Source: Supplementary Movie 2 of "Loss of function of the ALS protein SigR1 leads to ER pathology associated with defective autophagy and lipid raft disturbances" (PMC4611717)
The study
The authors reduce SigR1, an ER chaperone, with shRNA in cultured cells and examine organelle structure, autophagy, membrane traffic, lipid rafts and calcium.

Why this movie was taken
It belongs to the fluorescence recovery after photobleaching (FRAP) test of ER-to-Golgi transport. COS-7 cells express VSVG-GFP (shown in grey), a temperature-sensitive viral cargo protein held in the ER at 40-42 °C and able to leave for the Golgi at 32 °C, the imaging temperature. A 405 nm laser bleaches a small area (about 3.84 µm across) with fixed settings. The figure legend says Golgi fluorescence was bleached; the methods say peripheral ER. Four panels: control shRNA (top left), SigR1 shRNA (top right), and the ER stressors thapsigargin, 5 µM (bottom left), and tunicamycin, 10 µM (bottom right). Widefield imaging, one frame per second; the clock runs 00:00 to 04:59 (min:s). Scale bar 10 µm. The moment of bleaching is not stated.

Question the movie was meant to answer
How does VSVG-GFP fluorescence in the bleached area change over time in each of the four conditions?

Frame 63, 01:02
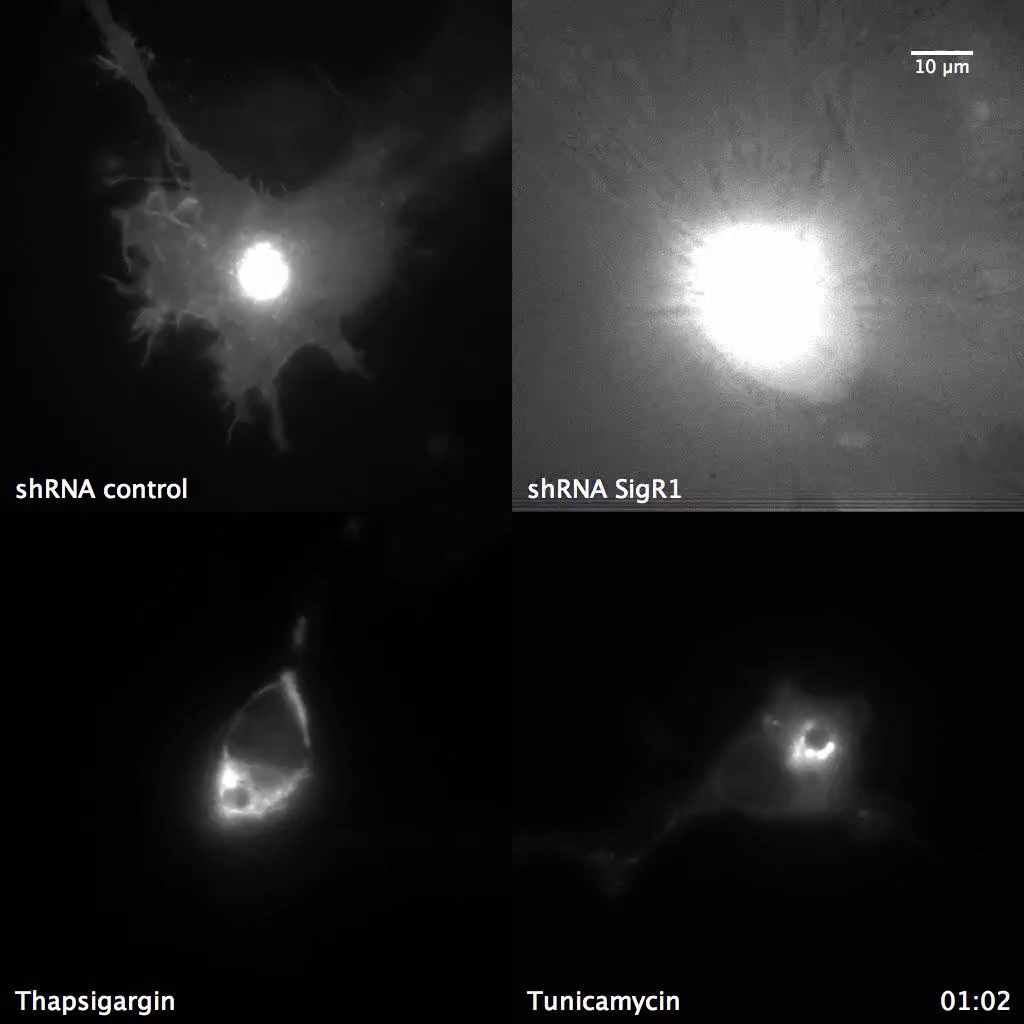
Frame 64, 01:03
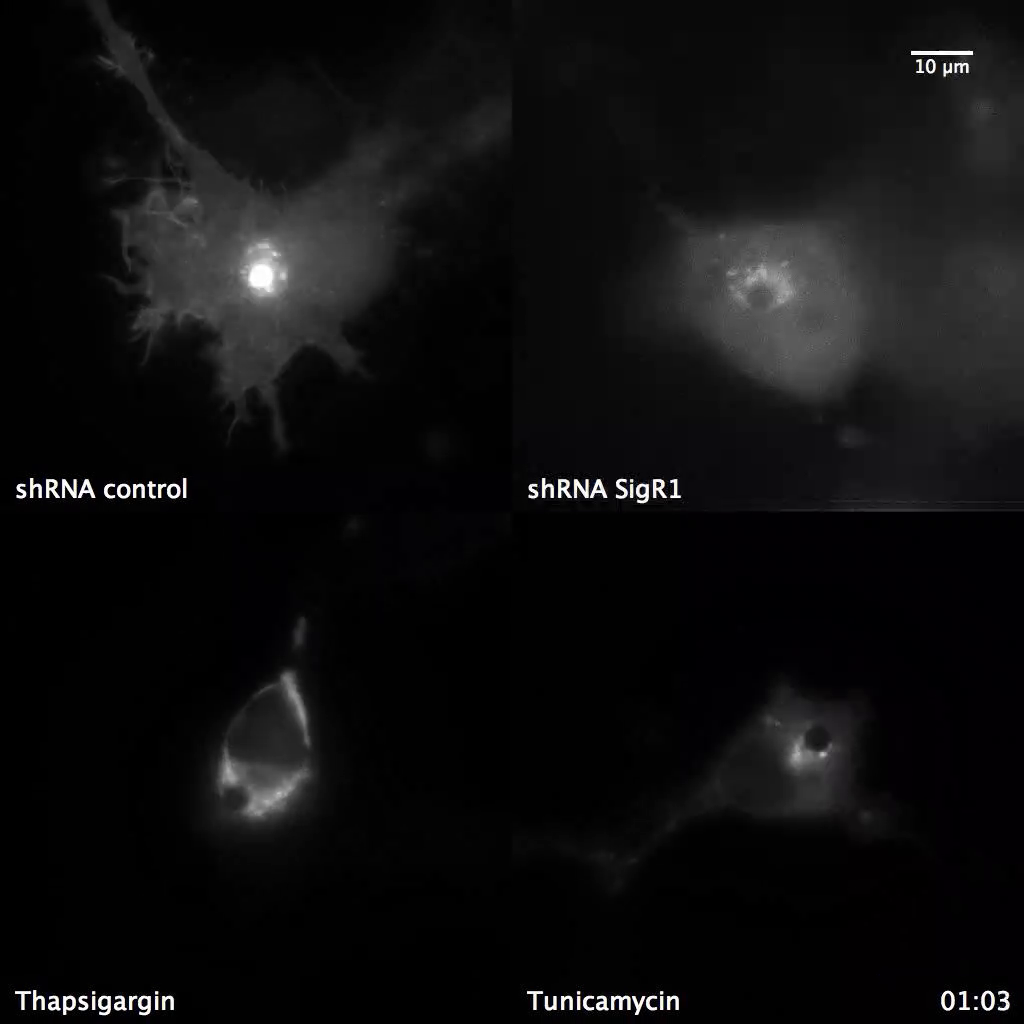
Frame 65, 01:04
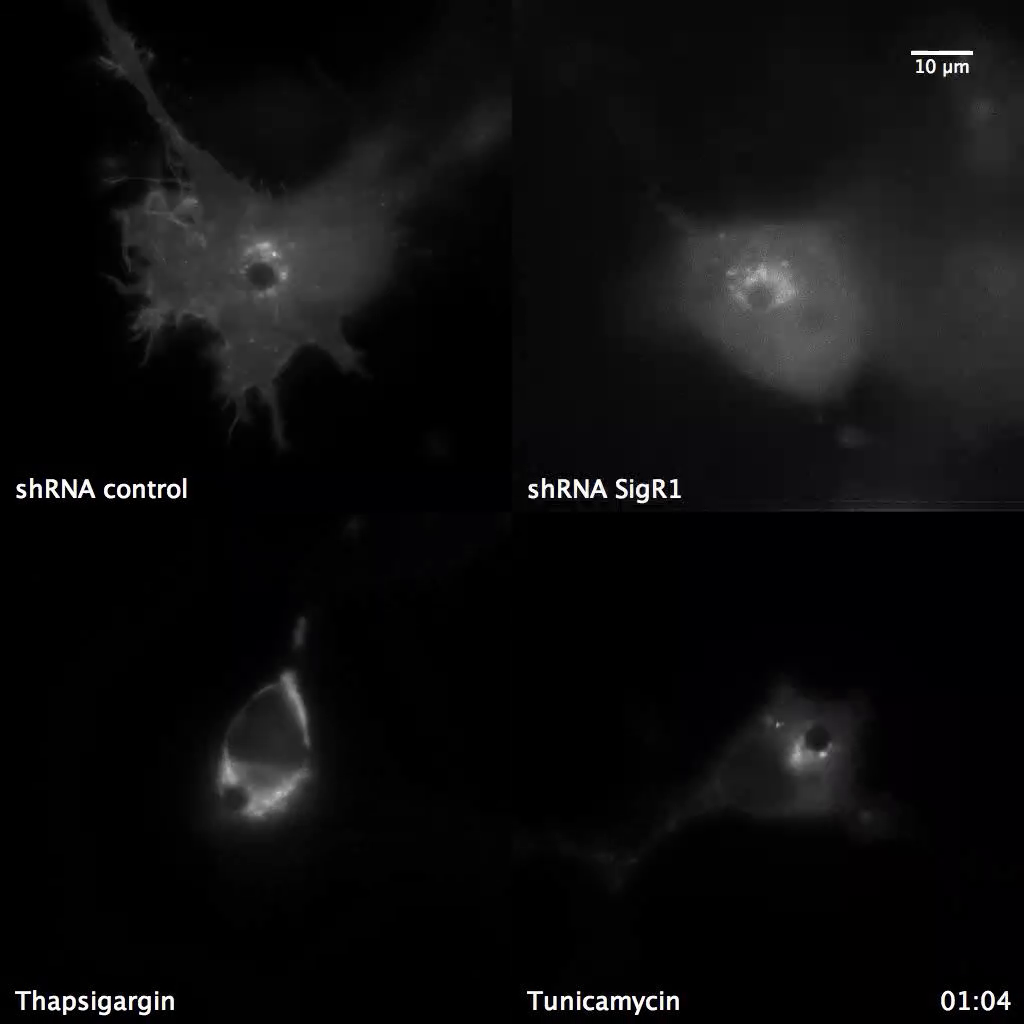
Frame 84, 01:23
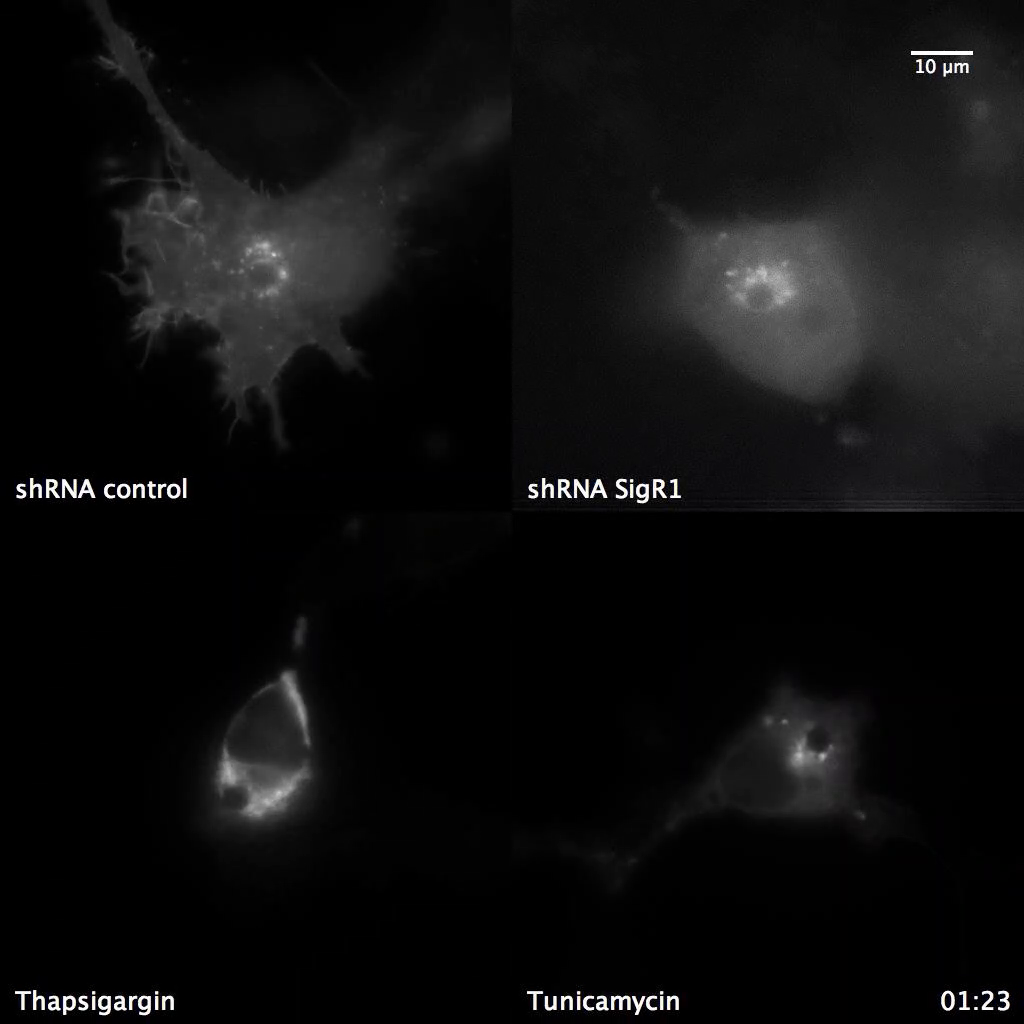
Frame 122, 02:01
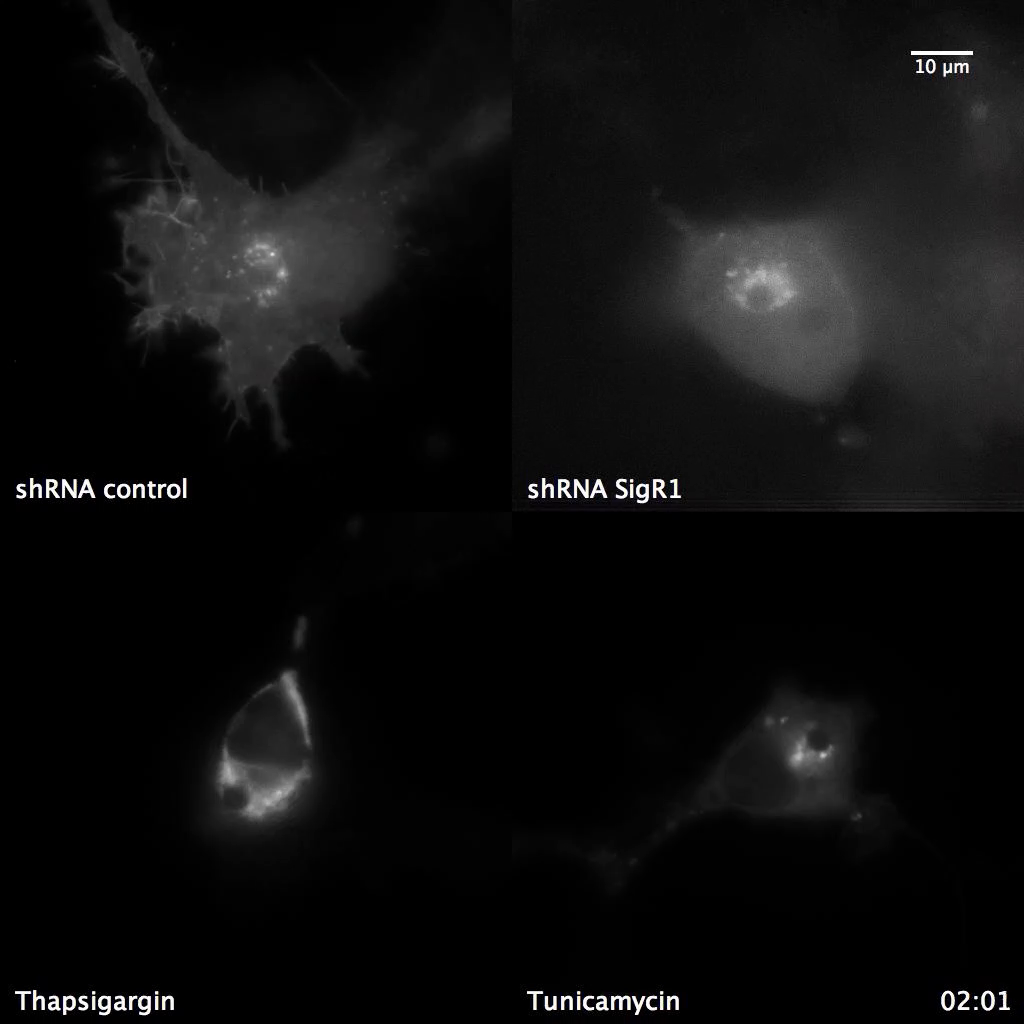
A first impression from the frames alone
VSVG-GFP behaves as immobile: the bleached hole keeps its sharp edge for four minutes. Frames: the round hole keeps its size, edge and darkness (0-2% regained), while the crescent, nuclear rim and cell outline barely move. Established knowledge: cargo free to diffuse in continuous ER would blur a hole of this size within tens of seconds, and blocked export would not prevent that. Inference: cargo may be aggregated or chaperone-bound after calcium-store depletion, the ER may be fragmented, the crescent may be a crowded Golgi that exchanges little, or the cell may be dying. This cell may therefore not be a simple control for slowed ER-to-Golgi transport.

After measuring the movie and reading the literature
Cargo protein frozen in one thapsigargin-treated cell
In the single thapsigargin-treated cell shown, a hole bleached into the fluorescent cargo stays equally dark and sharp for four minutes, so the visible cargo is not even spreading sideways, but whether the cell is alive, and why the cargo is stuck, was not tested.

First, what is missing: there is one thapsigargin cell, no viability dye, no ER or Golgi marker and no second protein in the same cell. The movie can show that cargo does not move here; it cannot show why.

VSVG-GFP is a membrane cargo that should leave the ER for the Golgi at 32 degrees. The authors bleach a spot and take refilling as ER-to-Golgi transport. In the thapsigargin cell the spot reads 0.227 just after bleaching and 0.229 four minutes later. Nine choices of hole size and reference give -0.1% to 1.0% recovery; the same choices give 12-16% for tunicamycin, 28-33% for SigR1 shRNA, 47-51% for VSVG alone and 55-58% for control. The edge stays equally sharp. A simulation from the cell's own image shows that diffusion of 0.0003 um2/s would have been noticed. A small pool exchanging during the laser seconds could be missed, because the hole floor is 19% of its start, much like the out-of-focus glow beside the cell.

A transport block removes new arrivals but should not stop spreading within continuous ER (established knowledge plus inference). The bright area looks like ER, since a thin nuclear rim runs into it, but that is inferred; the legend says Golgi and the Methods say peripheral ER.

Two causes are close. Cargo may be aggregated or chaperone-bound in a stressed living cell, or the cell may be dying. Relative to its texture, its interior changes least of five VSVG cells, already before the laser, which argues against laser damage and suits a dying cell. A raw motion count does not separate it from the SigR1 cell. The nearest paper opened speaks partly against calcium loss alone: in COS-7, thapsigargin slowed two chaperones 2- to 2.5-fold and left free ER mCherry and ERdj5 unchanged. Fragmentation is less likely, as thapsigargin caused none in neurons.

The paper plots low thapsigargin recovery: median mobile fraction about 0.13, lower whisker 0.10. So near-absence of refill is reported, and the complete arrest of this cell is an extreme that should not be extended to the group. Supplementary Figs 1, 4 and 5 add no thapsigargin FRAP. The passages read do not discuss immobility within the compartment. What remains is a reading: for this cell, thapsigargin is a poor plain control for slowed transport. Poorly mobile proteins in a stressed ER are a known kind, and an unread VSVG study recalled from memory may already cover most of it.

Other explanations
(1) Dying, dead or ATP-depleted cell: about 33%. For: small cell (about 28 x 20 um), little internal change even before the laser. Against: intact nuclear outline, no blebs. The low group result does not exclude it, since harsh treatment could affect the group. No viability test. (2) ER fragmented into isolated pieces: about 10%. For: would prevent refill. Against: crescent and rim look continuous at widefield resolution; 0.2 uM thapsigargin for 60 min gave no ER fission in 20 of 20 neurons (PMC2668765), at a lower dose in another cell type. (3) The crescent is Golgi that exchanges little: about 8%. For: the legend says Golgi; a Golgi without arrivals would refill less. Against: nuclear-rim shape; bleached patches in control and Movie 3 refill. (4) Laser crosslinking or display artefact: about 4%. Against: settings stated as constant, the 4 other VSVG cells recover, cell static before the laser, no exactly repeated frames. Crosslinking confined to the spot was not tested directly.

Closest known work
Nearest opened: PMC4316587. Same: COS-7, thapsigargin, ER FRAP, slower protein. Differs: luminal chaperones, 10 min, 2- to 2.5-fold slowing not arrest; free mCherry and ERdj5 unaffected; tunicamycin does not slow PDI1A. Left as new: near-complete arrest of a membrane cargo, in one cell of unknown viability. Others opened: PMC2668765, ER fission after ionomycin lowers FRAP in neurons, thapsigargin causes none; PMC6628656, slower ER cargo in atlastin-null COS-7, no thapsigargin seen; PMC6904874, UL148-GFP puncta recover poorly over 5 min; PMC7603030, transport in HeLa resists SERCA block by BHQ, no FRAP passage returned, which speaks against calcium loss alone stopping cargo. Lead from memory, not found in the search and not read: Nehls et al 2000, VSVG-GFP mobile when misfolded but immobilised by tunicamycin or ATP depletion; if right it is closer still in cargo and method and leaves little new.

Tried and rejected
Drift: at most 0.3 px. Choice of hole radius or reference: 9 combinations, thapsigargin never above 0.010. Repeated frames: none exact. Acquisition bleaching masking recovery: corrected, none. Insensitive measure: the 4 other VSVG cells recover. Frozen video: a synthetic 1 px shift or 15 puncta of 25% contrast would raise the >4% change fraction to 0.20 or 0.077 against 0.019 observed; a 0.5 px shift gives 0.069. Weak: blur-fit D values of a check do not fit Golgi refill, so the simulation of a check is used. Weak: the raw motion count does not separate this cell from SigR1 shRNA. Not separable: halo from scattered laser light or from cargo lost during the laser. My first draft said every cell plotted in the group was low; the figure shows percentiles, so that is withdrawn.

